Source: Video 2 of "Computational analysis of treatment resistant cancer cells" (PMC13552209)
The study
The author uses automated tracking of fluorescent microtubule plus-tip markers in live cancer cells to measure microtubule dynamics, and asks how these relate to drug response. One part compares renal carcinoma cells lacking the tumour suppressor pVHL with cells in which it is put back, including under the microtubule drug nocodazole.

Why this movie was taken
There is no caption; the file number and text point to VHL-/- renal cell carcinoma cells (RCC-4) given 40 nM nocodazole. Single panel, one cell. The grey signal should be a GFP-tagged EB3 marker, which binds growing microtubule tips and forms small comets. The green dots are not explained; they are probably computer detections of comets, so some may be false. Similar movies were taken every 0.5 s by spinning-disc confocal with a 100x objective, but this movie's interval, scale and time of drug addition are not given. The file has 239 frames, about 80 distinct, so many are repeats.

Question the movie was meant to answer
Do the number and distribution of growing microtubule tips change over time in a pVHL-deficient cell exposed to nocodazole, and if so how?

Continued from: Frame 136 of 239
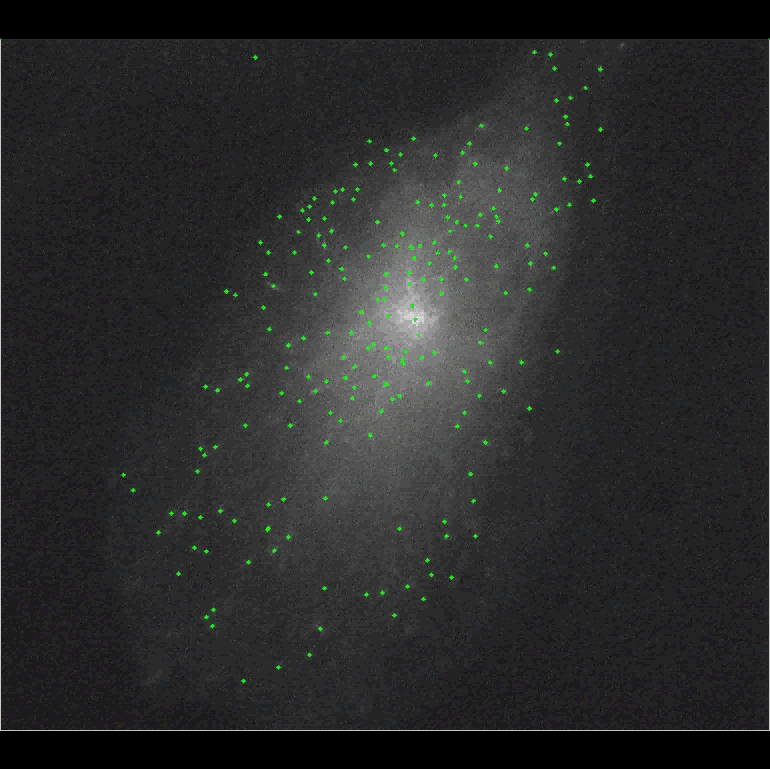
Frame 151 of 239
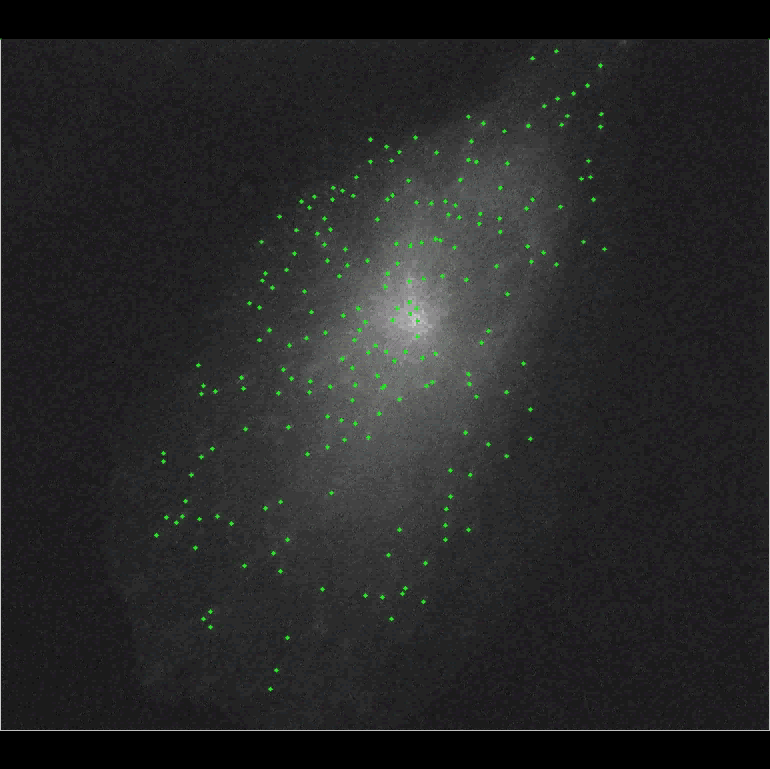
The plus ends go on growing slowly outward, and the array ends this interval with no clear net gain or loss. Many detections that can be matched at both cell ends, and some on the flank opposite the one they crowd, lie a very small step farther from the centrosome; on the crowded flank, many have hardly moved. Those may be tips almost stalled by nocodazole, or fixed EB3 structures.

Detections nearly halve, then surge and dip twice, finishing slightly below their start, while the EB3 focus stays in place. Many marks lost from the crowded flank in the first drop return at nearly the same positions. New microtubules would be unlikely to rebuild that pattern so quickly, so most of those structures probably never disappeared and their weak EB3 was only briefly missed. Marks outside the cell at both surges show that noise adds to the peaks. Neither rebound supports recovery from nocodazole, and the first drop does not show collapse.

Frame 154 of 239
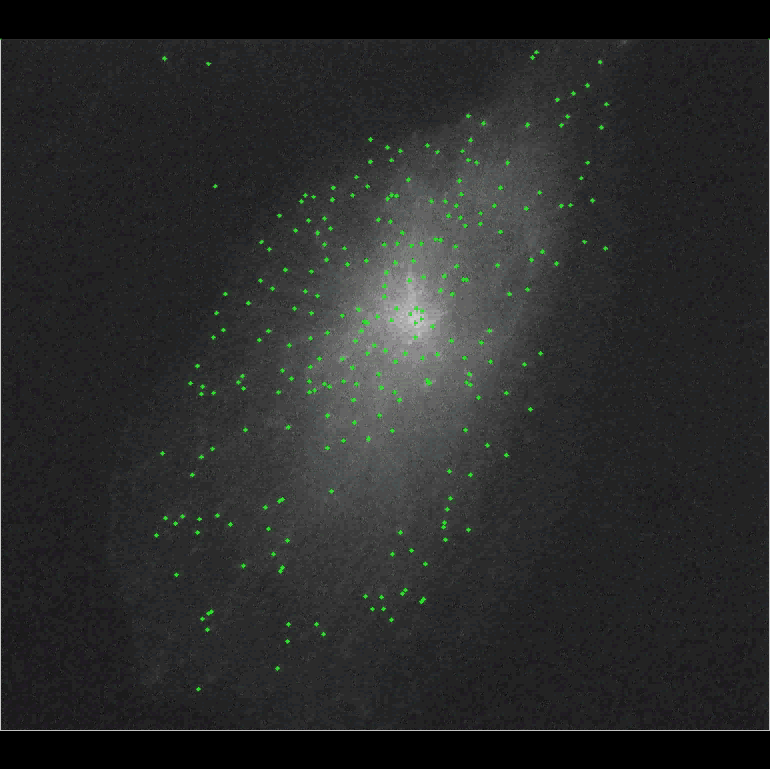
The array stays radial and centred on the centrosome, with no clear net gain or loss of growing ends. Individual detections barely move over this single image step, but the matched marks together still lean slightly away from the centrosome, so outward growth as a whole has not stopped. Which single ends are growing and which are stalled cannot be told.

Detections rise modestly, around the centrosome and toward the broad end, while the narrow end and flanks hardly change. A central gain is what new nucleation would first produce, but ends advancing in such small steps could not also have reached the broad region so quickly. Close pairs of marks are about as common as before, so double counting does not explain the rise. Three marks lie well outside the cell, so an occasional false spot contributes.

The haze around the EB3 focus is slightly brighter, but so is the area outside the cell, which points to image brightness more than to extra EB3. Stronger nucleation is possible but unsupported without a cohort spreading outward.

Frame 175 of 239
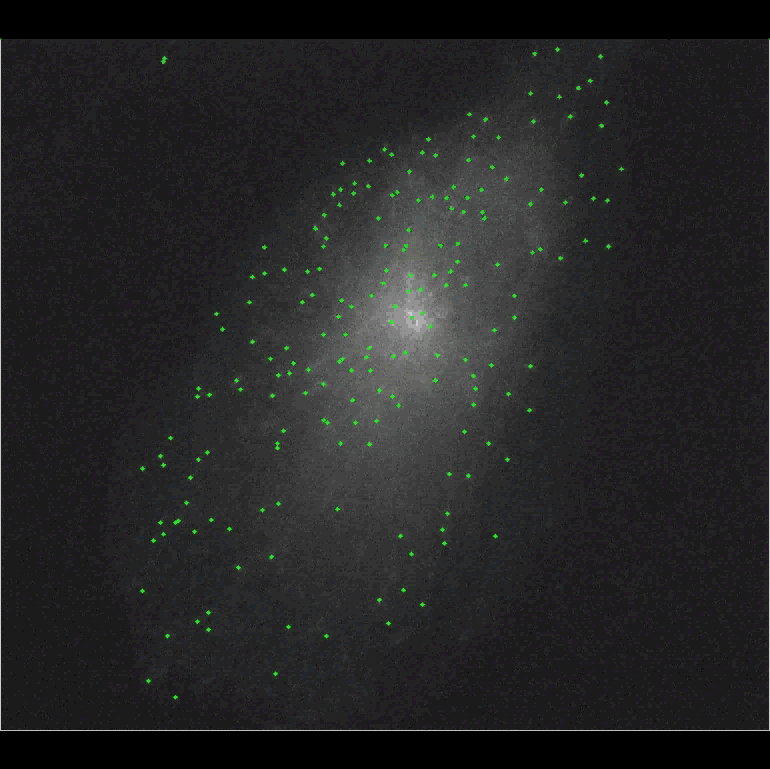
Plus ends continue to grow away from the centrosome, and the array stays radial. About two-thirds of the detections that can be matched lie clearly farther out, in opposite directions at the two cell ends. On the flanks some step outward too, while others barely move and may be nearly stalled.

Detections fall by more than half, partly recover, dip, surge and finish roughly a fifth below their start. About three-quarters of the marks lost in the first fall reappear where continued outward growth would place them, against one in ten by chance, so most of those tips never stopped. At the surge, marks crowd onto the single EB3 focus, so overcounting contributes; a few lie outside the cell, but false spots at that rate are a small part of it. No cohort then spreads outward, which argues against a burst of nucleation.

The EB3 focus and surrounding haze end dimmer, which could suggest EB3 leaving microtubules. However, the area outside the cell darkens too, and abruptly, so image brightness or contrast has probably changed. A few marks newly appear near the broad end's margin; tips may have reached it, but weak signals becoming detectable is equally plausible.

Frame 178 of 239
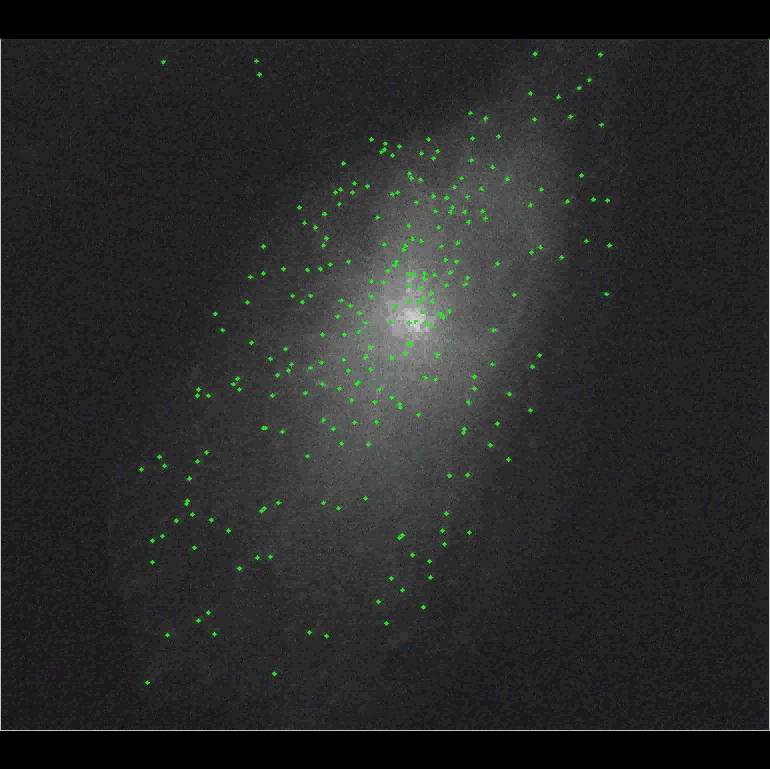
The plus ends keep growing outward, and the array stays radial, with no clear net gain. Single tips move too little to judge over one image step, but averaged together the matched tips again lean away from the centrosome.

Detections rise by roughly a fifth, most densely around the centrosome on the side facing the narrow end. The margins gain less, and a few marks disappear at the narrow end's tip. That central bias is what renewed nucleation would first produce, so a real contribution cannot be excluded. However, the EB3 focus and haze brighten together with the area outside the cell, which favours a change in image brightness. Their quick return also supports the last note's view that the dimming was not EB3 leaving microtubules.

Several new tight pairs point to overcounting, and a few marks outside the cell to occasional false spots. Only a cohort now spreading outward would support recovery from nocodazole.

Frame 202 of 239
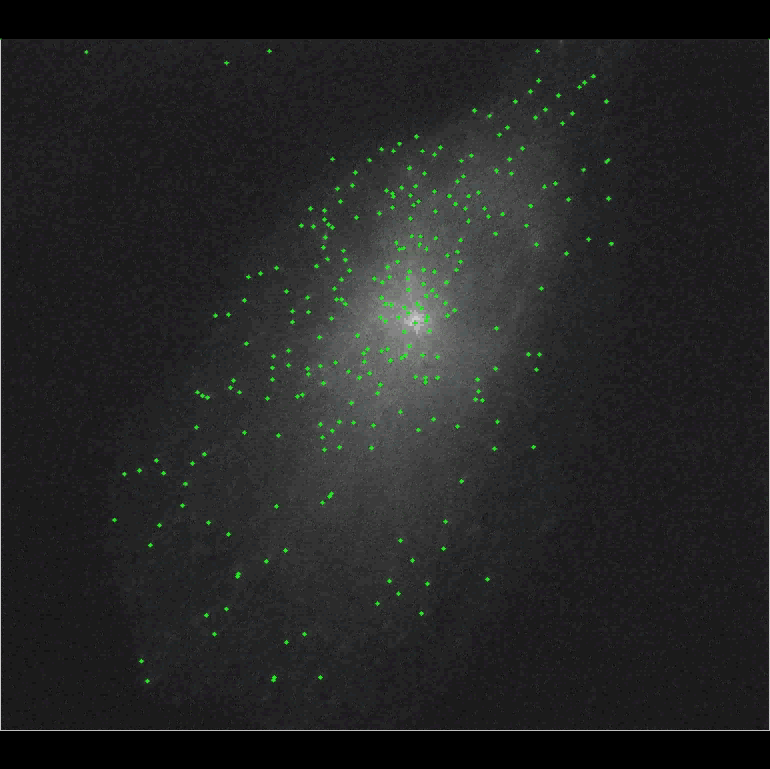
Plus ends are still growing away from the centrosome, and the array keeps its radial layout. Over this longer interval individual tips can be read: about 70% of matched detections sit a small step farther out, toward the broad end, the narrow end and parts of both flanks. Growth slowed by nocodazole but not stopped still fits, although without an untreated baseline the slowing itself is an inference.

The possible burst of nucleation in the last note fails its test. The dense marks beside the centrosome vanish and reappear there, instead of moving outward as a cohort of young microtubules would. Detections rise and fall by about half several times, from one distinct image to the next, and finish near their starting number, while the EB3 focus stays in place. Tips that persist across many images cannot be made and lost that fast, so detection rather than assembly most likely drives the swings.

The EB3 focus and haze end dimmer, but so does the area outside the cell, so EB3 loss is not shown. Fine, largely unmarked EB3 streaks on the less crowded flank suggest that microtubules there are undercounted.

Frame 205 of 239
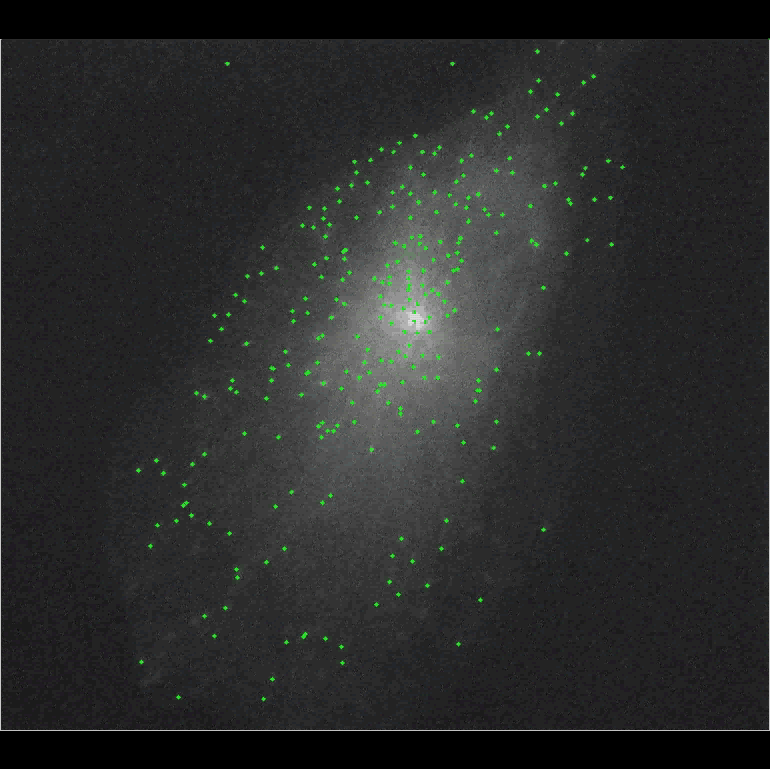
The microtubule array stays radial and centred on the centrosome, with no clear net gain or loss of growing ends. Single detections barely move over one image step, but averaged together the matched marks still lean outward, most clearly toward the broad end. The population of tips is therefore still growing, though the state of any one end cannot be told.

The EB3 focus and haze brighten again, together with the area outside the cell, so this is not evidence of more EB3 loading onto microtubules. Detections stay close to their previous number, around the centrosome as well as overall, so brighter haze by itself does not lift weak comets over the detection threshold.

A few marks appear at the broad margin while others vanish there, with no cohort spreading from the centre. One mark beyond the cell keeps its position almost exactly, as a fixed speck would, so even a persistent detection need not be a microtubule tip. Outward movement, not persistence alone, is what identifies growing ends here.

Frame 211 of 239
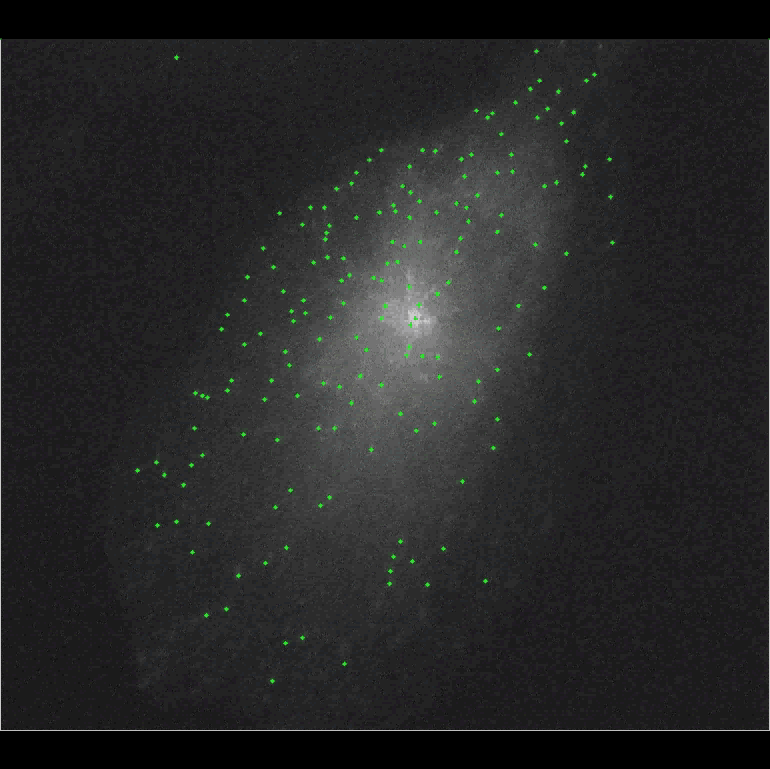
The plus ends probably keep growing slowly, and the radial array persists with no sign of collapse. Several matched detections sit a tiny step farther from the centrosome in opposite directions at the narrow and broad ends, although many others barely move.

Detections first hold steady, then fall by roughly 40%, most heavily around the centrosome. A real pause in nucleation would begin there, but the EB3 focus remains, and a fine, largely unmarked streak reaches from it toward the narrow end. Microtubules are therefore probably still growing out from the centre and being missed. The haze and the area outside the cell darken together, so EB3 loss from microtubules is not shown.

Several close pairs on the flanks return to single marks near the same positions, which supports double counting, though one tip of a pair could have stalled. The mark that stayed fixed beyond the cell has gone, consistent with noise rather than a tip.

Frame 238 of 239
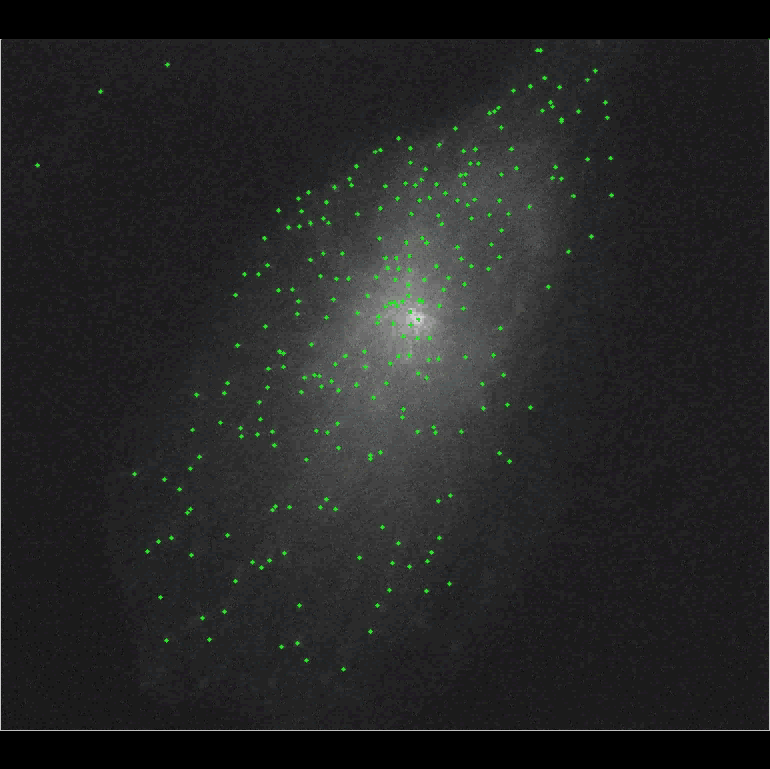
The plus ends end the movie still creeping away from the centrosome, in an array that has kept its radial layout. Over three-quarters of matched detections, at both ends and on the flanks, sit a small step farther out, in opposite directions at the two ends. Tip growth that continues under nocodazole remains the best reading, although closely spaced detections could be mismatched.

Detections wander upward, surge, then halve in a single image step and rebound in the last, finishing about half above their start. The gain reaches the centrosome, the crowded flank and both ends together, while the EB3 focus does not strengthen. A population of growing ends could hardly be lost and rebuilt that fast, and about half of the marks lost in the late drop are already back near their old positions, so detection rather than assembly most likely drives this swing. A late addition of new tips cannot be excluded, as the movie ends before a cohort could spread.

Overall, this cell shows persistent outgrowth and no collapse of its array, but its counts reveal no trustworthy trend. Without an untreated or pVHL-restored cell, drug tolerance cannot be judged.

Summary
The centrosome appears to anchor a radial microtubule array. Plus ends extend by adding GTP-tubulin, and EB3 binds the fresh cap, so comets report growth. In U2OS cells, 100 nM nocodazole slows comets without stopping them [PMC8657032]. With no interval given, times here are frame numbers; every third frame is a new image.

From frame 1 to 238, the cell keeps its EB3-rich focus and radial layout. Plus ends creep outward throughout, by about 0.05% of the visible cell length per image, at both ends and on the flanks, with no sideways bias. The EB3 signal between the marks moves outward too, while the centrosome stays put and the cell margin does not expand. The step is similar through the movie, perhaps slightly smaller in the last quarter. Single tips can be read only over several images, but the average is outward even over one.

Detections swing across the whole cell, between about 100 and 310, often doubling or halving from one image to the next: about 127 at frame 1, 303 at 91, 106 at 106, 108 at 163, 291 at 232, 145 at 235 and 273 at 238. No cohort of young tips spreads from the centrosome, even after the dense ring at frame 91.

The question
The movie answers partly. The distribution of growing tips shows no clear lasting change: the shares near the centrosome, at each end and on the flanks stay within a few percent from quarter to quarter, with continued outgrowth and no collapse. The swings in number are mostly not assembly and loss. About two-thirds of marks lost in a large drop return where continued outward growth would place them, against one in ten by chance, and bridging such gaps gives a fairly steady tip number from frame 25 to 217. Double counting adds at the peaks; marks outside the cell are usually few, so such noise is minor unless the haze raises it. The average count drifts up by about 15% between the first and last quarters, too little beside the swings to show more growing ends. Two other movies of the paper in the same format, conditions not given, show similar small steps and swings, so neither can be assigned to nocodazole here. The drug's effect, and pVHL's role, cannot be judged without a known untreated or pVHL-restored cell, the scale, and the time of drug addition.

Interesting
1. EB3 stays concentrated at the centrosome throughout, at near-constant strength above background. It may be held there, as EB3 is at centriolar satellites in some cells [PMC4518901], or be many overlapping newborn tips. I am confident that it persists, but unsure why. Co-imaging a centrosome marker, measuring EB3 recovery after photobleaching, and depolymerising microtubules fully would separate these.

2. An EB3 streak facing the narrow end is present all through the movie and is brightest around frame 67, even where it carries few marks. Successive microtubules may follow one track or bundle, perhaps biasing transport toward that end. I have moderate confidence in a lasting structure, less in a shared track. Tubulin co-imaging would test it.

3. A zone on the broad-end side of the centrosome holds fewer marks than either side of it in every quarter of the movie. Its haze is brighter than at its sides. It could be the nucleus excluding microtubules, or a thick region where haze hides comets. The zone is real, but I have low confidence in either cause. A DNA dye and a z-stack would decide, and would show whether the centrosome sits on the narrow-end side of the nucleus.

